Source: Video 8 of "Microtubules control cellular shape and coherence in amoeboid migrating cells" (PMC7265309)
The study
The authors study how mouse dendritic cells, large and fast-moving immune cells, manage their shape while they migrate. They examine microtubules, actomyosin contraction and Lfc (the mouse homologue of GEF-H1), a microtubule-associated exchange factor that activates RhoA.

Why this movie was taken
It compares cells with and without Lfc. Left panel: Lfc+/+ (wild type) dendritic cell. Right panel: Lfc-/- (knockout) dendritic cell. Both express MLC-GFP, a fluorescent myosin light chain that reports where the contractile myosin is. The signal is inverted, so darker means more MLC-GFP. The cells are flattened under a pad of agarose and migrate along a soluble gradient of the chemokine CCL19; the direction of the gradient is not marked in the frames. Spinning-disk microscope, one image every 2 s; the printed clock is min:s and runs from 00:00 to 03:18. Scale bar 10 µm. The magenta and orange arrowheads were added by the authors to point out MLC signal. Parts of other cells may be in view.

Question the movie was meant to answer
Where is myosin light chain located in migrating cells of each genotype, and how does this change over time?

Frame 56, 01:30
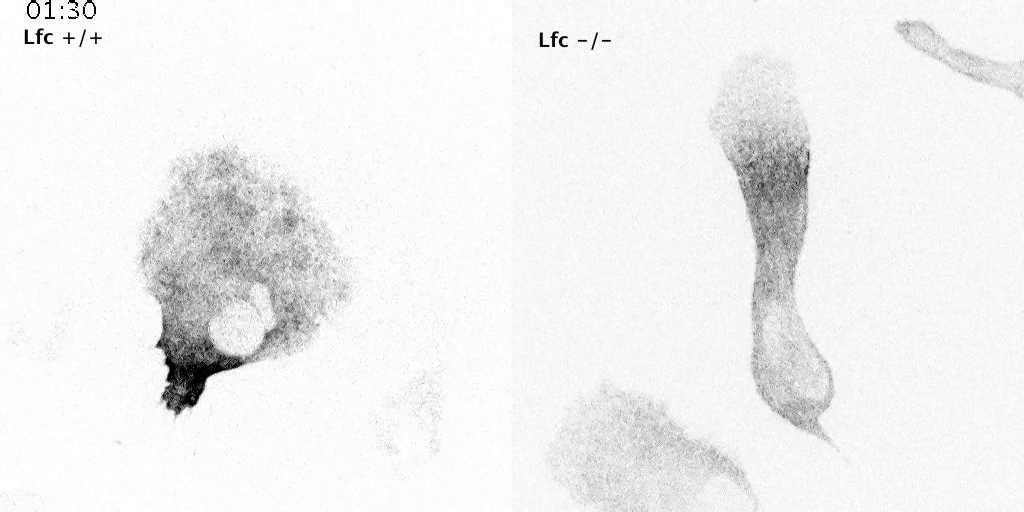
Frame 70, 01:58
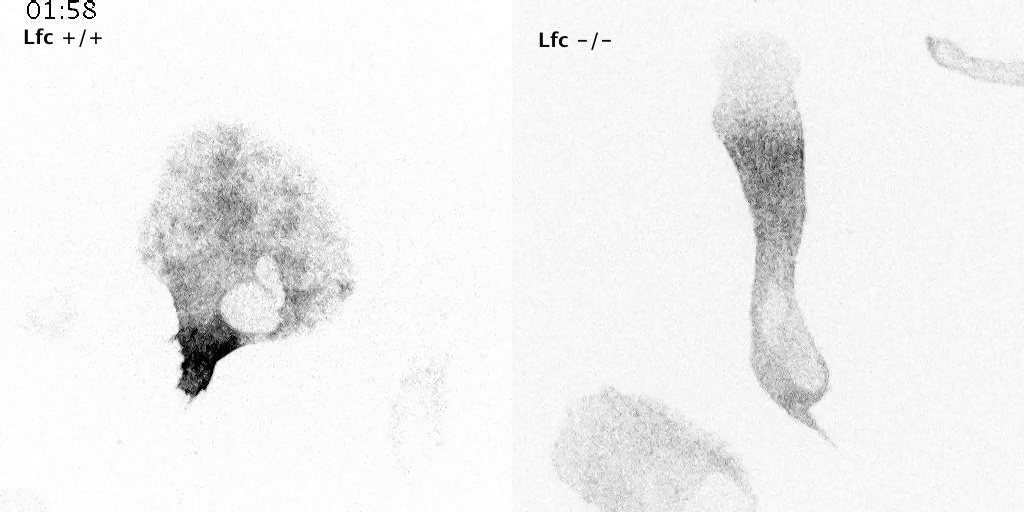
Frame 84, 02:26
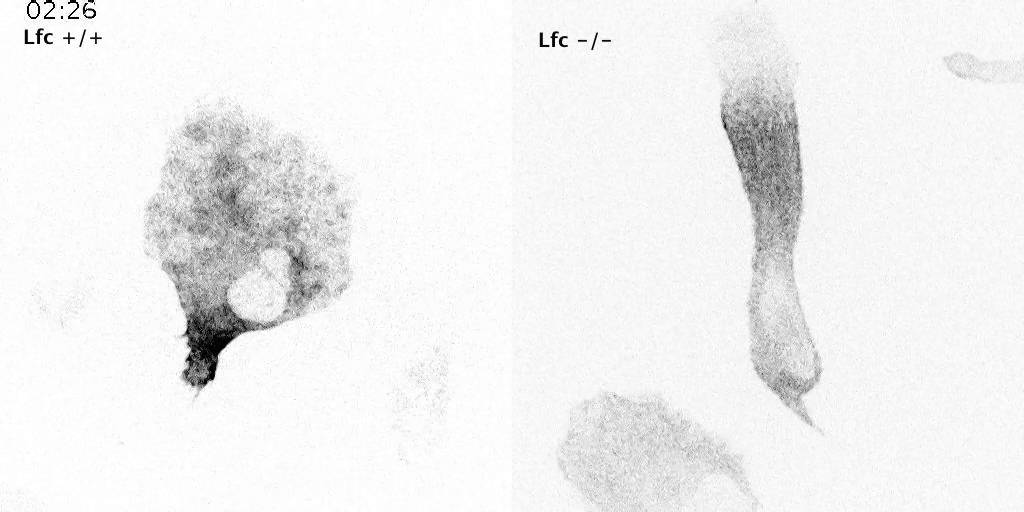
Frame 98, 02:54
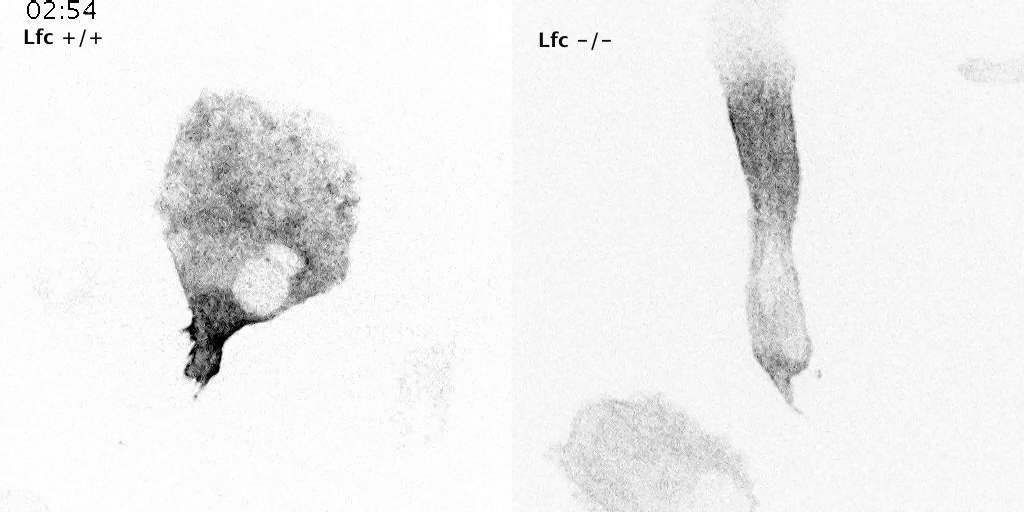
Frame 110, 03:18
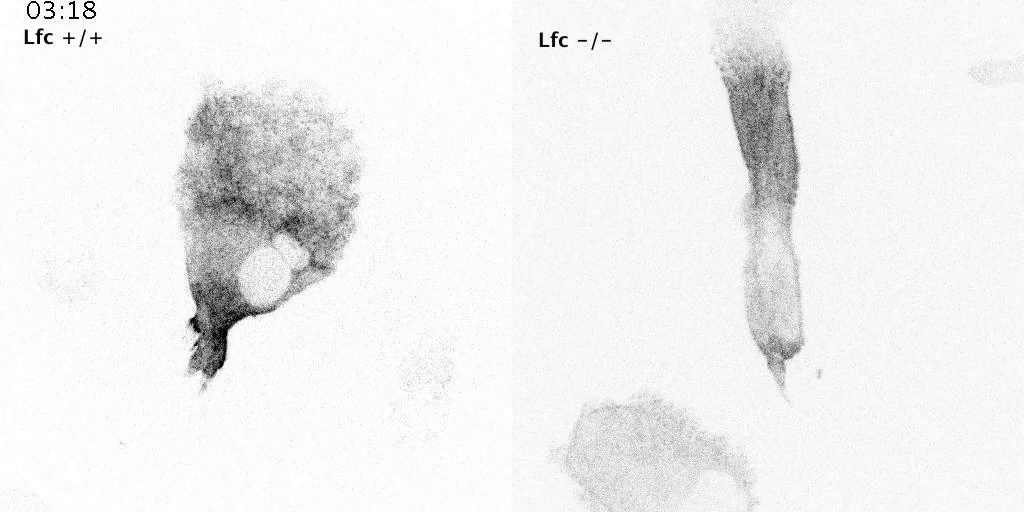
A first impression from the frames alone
The wild-type cell also builds a forward myosin arc ahead of its nucleus late in the movie. From about 02:40 lamellar MLC gathers in an uneven arc ahead of the nucleus, with a fairly abrupt border to a paler, smoother zone between arc and tail. This gives two myosin-rich regions separated by a poorer one, the same order along the axis as in the knockout but with the weights reversed. It emerges as tail withdrawal slows. This suggests (inference) that both genotypes possess a forward and a rear site and that Lfc shifts the balance, rather than the knockout inventing a new site. A focus change near 02:40 could exaggerate it, but the arc keeps sharpening afterwards.

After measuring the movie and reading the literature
Normal dendritic cells also gather myosin ahead of nucleus
In the one normal cell filmed, a second myosin-rich zone becomes visible ahead of the nucleus as the tail stops retracting, and it fits the "central" myosin pool that the authors already describe in both normal and knockout cells.

What is missing comes first: one cell per genotype, no volume marker, no perturbation. Cause cannot be tested here.

A migrating dendritic cell pulls its tail in with myosin. The wild-type cell in this movie holds most of its myosin light chain there, the knockout most of it in a band far ahead of its nucleus. The first reader saw that, late on, the wild-type cell (1 of 1) also shows a myosin-rich arc ahead of its nucleus.

The arc is there. In a strip left of the nucleus, arc signal rises from 54 grey levels (frames 63-71) to 118 (106-110), while the paler zone behind goes from 85 to 73 and the tail root from 186 to 153. The arc/pale ratio climbs from 0.64 to 1.63, similarly for four box choices, and on both sides of a focus-like step at frame 91. It starts earlier than reported, with a border from about frame 68. Tail speed falls from 15 to under 2 µm per minute meanwhile.

Several measurements narrow this. In windows fixed on the substrate the ratio rises only from 1.05 to 1.33, within the range of lamella controls, and is flat at the end. The border barely moves over frames 68-100 while the nucleus comes about 5 µm closer. So much of the "building" is the nucleus approaching an existing pattern. Right of the nucleus there is no pale gap. The frame 91 step brightens the arc more than the pale zone.

The interpretation is partly supported. That the knockout's forward site is not new is the paper's own conclusion: wild-type cells have a tail pool and a central pool "at the base of the lamellipodium and around the nucleus", and the knockout keeps the central one (Fig. 5, n = 7 per genotype). That this arc is that pool is my inference. That both genotypes keep a rear site rests on 1 of 1 knockout cell, whose rear peak is 0.44-0.71 of its forward band but separate from it only from frame 50. Fig. 5c plots such a peak, while the text calls peripheral polarization completely lost.

Fig. S4a-b show another cell with a forward band, paler zone and fading tail, but its band is dark before it stalls. In immature dendritic cells, myosin at the front accompanies slowing (PMC4491822), a related but different case. What remains unreported is timing and a fixed border in one cell. The finding is ordinary.

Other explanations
Refocusing onto a cortex plane: contributes (frame 91 step) but contrast rises before it; as sole cause, about 10%.
Moving reference, i.e. mostly the nucleus approaching an existing pattern, with little true gathering: strongly supported as a contributor (substrate-fixed ratio only 1.05 to 1.33); as nearly the whole story, about 35%. This does not conflict with the arc being the central pool.
Thickness or volume effect: untested, no volume marker. Pale zone brightness stays level while the arc rises, which argues against thinning as the cause of the change but not of the gap; about 20% as a major contributor.
Transfer of myosin from tail to arc: tail falls as arc rises, but no tail-to-arc flow was seen and the flow measure is coarse; about 10%.
Forward myosin actively stalling the cell: rise and slowing overlap, and tail speed is already falling before the arc appears, which counts against the arc starting it; about 10%.

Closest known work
Nearest: PMC7265309 (the source; passages and figures opened). Same two pools, same conclusion that the central pool is kept without Lfc. Left as new: only the timing and the substrate-fixed border in one cell.
PMC4491822 (Chabaud 2015, passages opened): immature dendritic cells in microchannels enrich myosin IIA transiently at the front, weakening the back-to-front gradient and slowing the cell. Same: more forward myosin with slowing. Differs: immature cells, Ii-dependent, at the cell front rather than near the nucleus.
PMC12533555 (Kif5b/GEF-H1 in dendritic cells, passages opened): GEF-H1, RhoA and migration; passages read report no forward myosin arc.
PMC4796365 (abstract only): perinuclear Arp2/3 actin in constrictions, not myosin under agarose.

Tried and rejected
Pure focus artefact: rejected, contrast rises on both sides of the frame 91 step in nucleus coordinates. Bleaching: rejected, arc rises while pale stays level. Box choice: four variants agree on the left of the nucleus, but the right side does not show the gap. Substrate-fixed windows: came out weaker than the nucleus-frame measure and narrowed the claim. First nucleus track failed near frames 45-50 and was interpolated. Patch flow was quantised to 0.33 px/frame and read zero in the forward lamella, possibly noise or fixed pattern, so it is not used for speeds. V7 has no MLC.

